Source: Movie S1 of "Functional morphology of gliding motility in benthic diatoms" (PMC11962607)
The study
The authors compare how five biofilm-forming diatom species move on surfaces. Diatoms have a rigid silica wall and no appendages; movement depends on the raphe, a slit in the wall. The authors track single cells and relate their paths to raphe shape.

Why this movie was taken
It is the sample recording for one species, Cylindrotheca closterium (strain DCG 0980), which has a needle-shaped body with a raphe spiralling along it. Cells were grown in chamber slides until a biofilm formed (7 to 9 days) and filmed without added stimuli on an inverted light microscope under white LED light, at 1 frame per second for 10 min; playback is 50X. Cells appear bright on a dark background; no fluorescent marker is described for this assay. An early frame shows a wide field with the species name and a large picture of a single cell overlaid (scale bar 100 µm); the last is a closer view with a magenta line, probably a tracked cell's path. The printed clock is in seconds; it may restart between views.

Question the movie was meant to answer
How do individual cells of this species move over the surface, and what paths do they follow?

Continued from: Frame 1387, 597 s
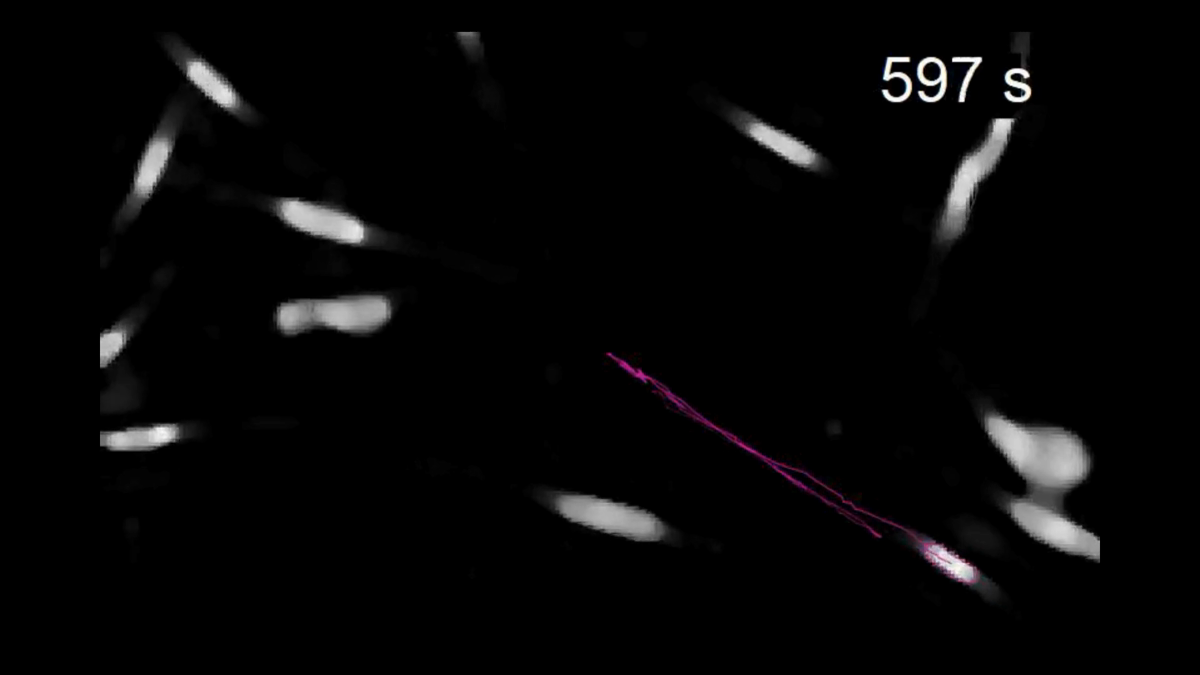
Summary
Each Cylindrotheca closterium cell is a stiff needle that glides along its long axis. In raphid diatoms generally, myosin on actin beneath the raphe is thought to pull on adhesive mucilage [PMC11420354]; none of this machinery is visible here. Cells crossed open surface on nearly straight or gently bowed paths in different directions, typically at 1–2.5 µm/s with bursts to about 3.5–5 µm/s, while others shuttled over tens of micrometres or stayed put. Fixed bodies argue against drift. The population also quietened: average net speed fell from about 0.6 µm/s at 36–66 s to 0.2 µm/s by 216–246 s and stayed near 0.2–0.3.

The close view replays the left part of the same field. There the tracked cell reversed near 24 s, ran about 160 µm until 120 s, then backed up without turning its body (141 s). It shuttled in short legs from about 156 to 237 s and in longer ones to 390 s. It then advanced to 456 s, lost that ground by 516 s, stalled near 561 s and ran forward about five visible body lengths by 597 s. Neighbours changed speed and direction at other times, so reversal appears to be controlled cell by cell, even though overall activity fell together early on.

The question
The movie answers this partly. Cells move along their body axis in nearly straight runs, broken by stalls and by reversals that closely retrace the path. The wide view from 36 to 594 s shows long runs and shuttling side by side. The outbound track at 66 s, the reversal at 141 s, and the overlapping but slightly diverging legs at 390 and 597 s show the pattern in one cell: its legs lie within a few micrometres of one line. It made seven clear reversals in under 500 µm, whereas Craspedostauros australis reverses about once per millimetre [PMC13056149]. Tight curves or circles did not appear. One tracked cell cannot establish how typical this pattern is, and the movie cannot show how the spiral raphe produces it: raphe, mucilage and motors are unseen, and rolling is unresolved.

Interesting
Stalls preceded both resumed travel (282–294 and 411–423 s) and reversal (near 120 s), often without visible contact. Opposed raphe traction may balance, as in the myosin tug-of-war proposed for C. australis [PMC11420354], or strands may hold the cell. I am confident of the stalls, not the cause. Traction-force imaging with labelled mucilage, plus partial actin or myosin inhibition, could separate these.

The early slowdown is clear, but its cause is unknown. Seminavis robusta, measured the same way in the study's companion movie, shows no such drop, so a fading response of this sample to illumination or handling is a guess. Filming after longer adaptation, or changing the light midway, would test it.

Isolated cells changed apparent width abruptly (105–120 s), and one narrowed while gliding (150–156 s), but a neighbour advanced without narrowing. Cells may roll with the spiral raphe, though loosely coupled to distance. My confidence is moderate to low because focus could contribute. Beads on the wall or fast 3D imaging would measure roll per distance.

Reversals kept the tracked cell near one line, whereas a newcomer's axis swung about 18° around its crossing (540–561 s). Contacts might thus help cells reorient and explore. This is one event, and the turn continued past the crossing, so confidence is low. Comparing turning rates across cell densities, or placing obstacles, would test it.

